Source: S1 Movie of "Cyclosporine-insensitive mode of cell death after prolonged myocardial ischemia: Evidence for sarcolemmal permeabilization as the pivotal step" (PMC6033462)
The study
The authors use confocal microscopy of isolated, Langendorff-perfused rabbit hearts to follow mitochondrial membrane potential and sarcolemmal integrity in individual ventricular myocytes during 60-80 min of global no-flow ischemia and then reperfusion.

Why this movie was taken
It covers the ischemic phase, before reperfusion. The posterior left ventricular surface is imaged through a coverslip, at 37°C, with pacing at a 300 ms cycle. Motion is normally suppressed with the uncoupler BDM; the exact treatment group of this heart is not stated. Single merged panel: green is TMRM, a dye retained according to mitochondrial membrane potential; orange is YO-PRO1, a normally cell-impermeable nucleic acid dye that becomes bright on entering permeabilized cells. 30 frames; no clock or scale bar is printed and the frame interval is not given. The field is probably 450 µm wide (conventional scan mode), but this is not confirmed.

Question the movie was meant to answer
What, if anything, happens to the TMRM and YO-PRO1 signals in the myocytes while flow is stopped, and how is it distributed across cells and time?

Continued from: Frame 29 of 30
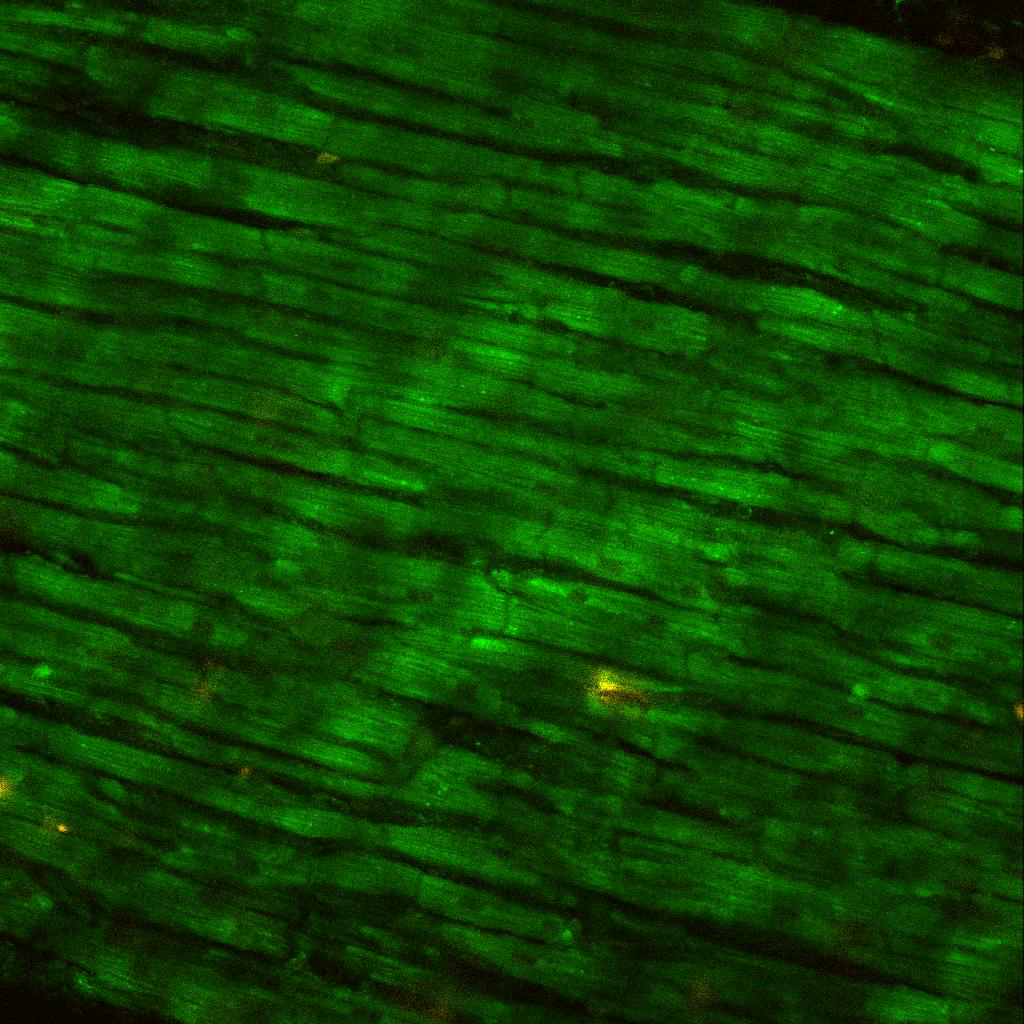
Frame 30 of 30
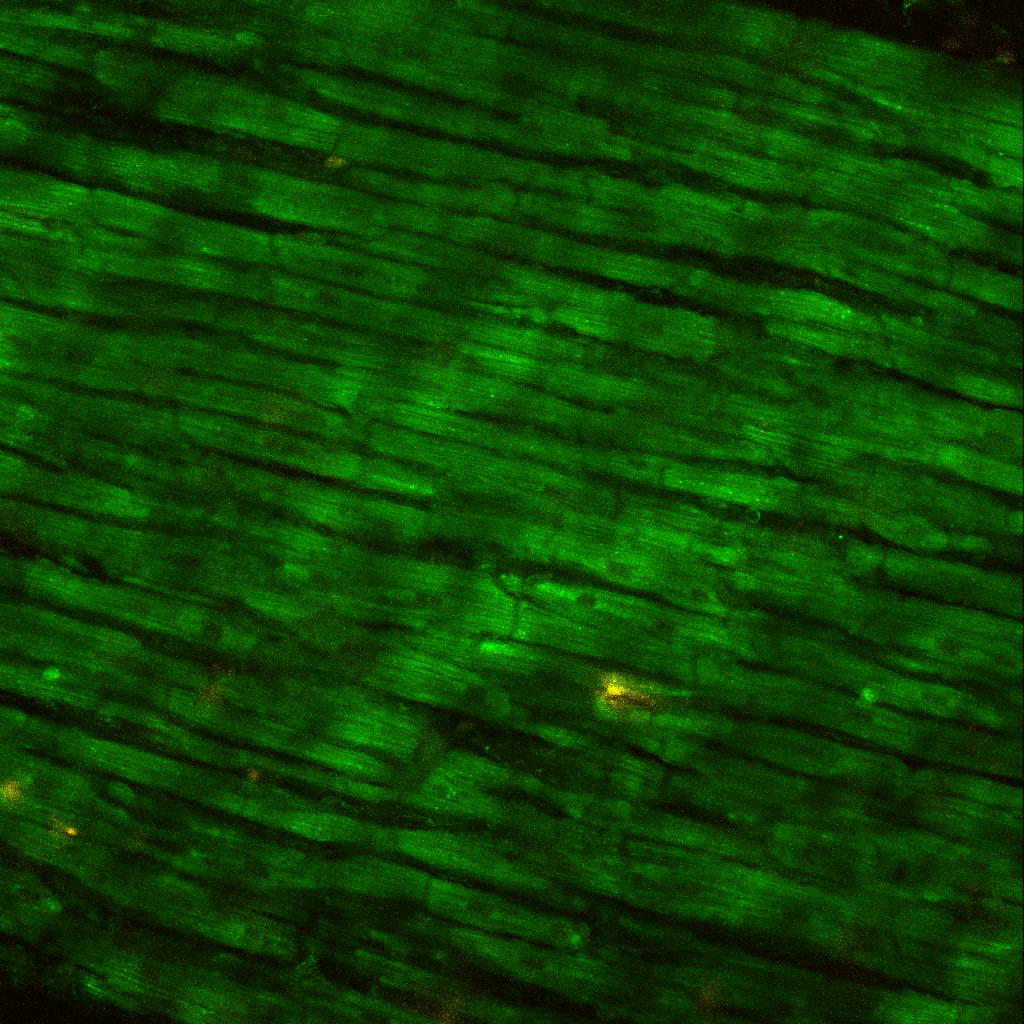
The myocytes end the movie still polarised, with no new sarcolemmal failure established. Over this last interval the myocardium slides a little further along the fibres as one piece and keeps its length, so the shortening of the first third of the movie is still held. TMRM falls by only about 2%.

The persisting mitochondrial rows matter because, without flow, TMRM released by a depolarised mitochondrion could linger in the cell and blur the pattern rather than wash away. Rows, and the few nuclear profiles still seen as dark, therefore argue for retained potential, probably supported by residual respiration or reverse ATP synthase activity, which can't be told apart here.

The central YO-PRO1 body stays compact beside its junction and doesn't spread. Across the movie, then, the ischemic muscle shortens and folds its surface layer early, while its mitochondria show only a gradual, shared TMRM fading without cell-by-cell collapse. Because elapsed time is unknown and the plane drifted, later or deeper failure remains possible.

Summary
Left ventricular myocytes, joined at intercalated discs, package mitochondria in rows between myofibrils. Respiration, or ATP synthase running in reverse (PMC9106352), can sustain the mitochondrial potential that retains TMRM, while an intact sarcolemma excludes YO-PRO1. No clock is shown, so times are frame numbers.

In frame 1, nearly every in-focus myocyte is energised, with dark nuclei. From frames 1 to 10 the tissue shortens by about 11% along its fibres without narrowing, fastest before frame 8, then holds that length to frame 30. Surface myocytes keep their sarcomere spacing and instead buckle, and oblique creases cross the strands (frames 3-8). Cells beside the creases keep TMRM and the section later meets continuous strands there, so folding is likelier than tearing. The section then reaches straight, probably deeper muscle with shorter sarcomeres, and the last buckled strips are gone by frame 21. TMRM falls by about 30% from frame 13 to 30, across many cells at once. Most YO-PRO1 bodies drift or change focus with the tissue. One central patch, faintly present from about frame 2, sharpens into a compact body (frames 13-30), while surrounding myocytes keep TMRM.

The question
The movie answers this partly. While flow is stopped, TMRM becomes dimmer and less sharply patterned across the tissue, but no visible myocyte fails individually. In the study's reperfusion movies, by contrast, single myocytes lose TMRM across the whole cell and take up YO-PRO1, with labelled nuclei visible in many; nothing like that occurs here. Some mitochondrial rows persist in frame 30, so potential isn't wholly lost. Dark nuclei are much harder to find by then, so partial depolarisation with dye spreading through the cell is possible; depth, blur and bleaching remain alternatives. YO-PRO1 shows no spreading wave of myocyte permeabilisation, and the one strengthening central signal has no established cell type. Contracture-like shortening therefore precedes any visible loss of potential or membrane integrity in single cells. Because the plane changed and elapsed time is unknown, the onset of failure can't be determined.

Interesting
1. Surface myocytes buckle while muscle below them runs straight. The buckled cells keep a sarcomere repeat just under 2 µm, whereas the straight cells repeat at about 1.7 µm (if the field is 450 µm wide). Probably the deeper muscle contracted and passively folded the surface layer; wavy fibres are often found beside strongly contracted muscle (PMC12325465). Shortening and buckling are clear. Rigor from ATP shortage is likely but unproven, and calcium-driven contraction or recoil after pressure loss could contribute. Surface cells may have been spared by oxygen from outside, which is a guess. Repeated z-stacks at controlled ventricular pressure, with ATP and calcium reporters and with and without BDM, would separate these.

2. The TMRM fading is shared rather than a cell-by-cell mosaic. Coupled myocytes might run down together, or optical loss might mimic this. I have low confidence in a metabolic cause. Time-matched perfused controls, focus tracking and a potential-insensitive mitochondrial marker would test it; blocking ATP synthase would show whether reverse operation supports the remaining potential.

3. A YO-PRO1-positive body beside an intercalated disc becomes more distinct while surrounding cells keep TMRM. It could be a damaged capillary or interstitial cell, or one isolated myocyte. A permeabilised nucleus is likely, and as a faint patch was there early, focus explains much of the change; further dye uptake isn't excluded. Endothelial and sarcolemmal labels with z-stacks would identify it.

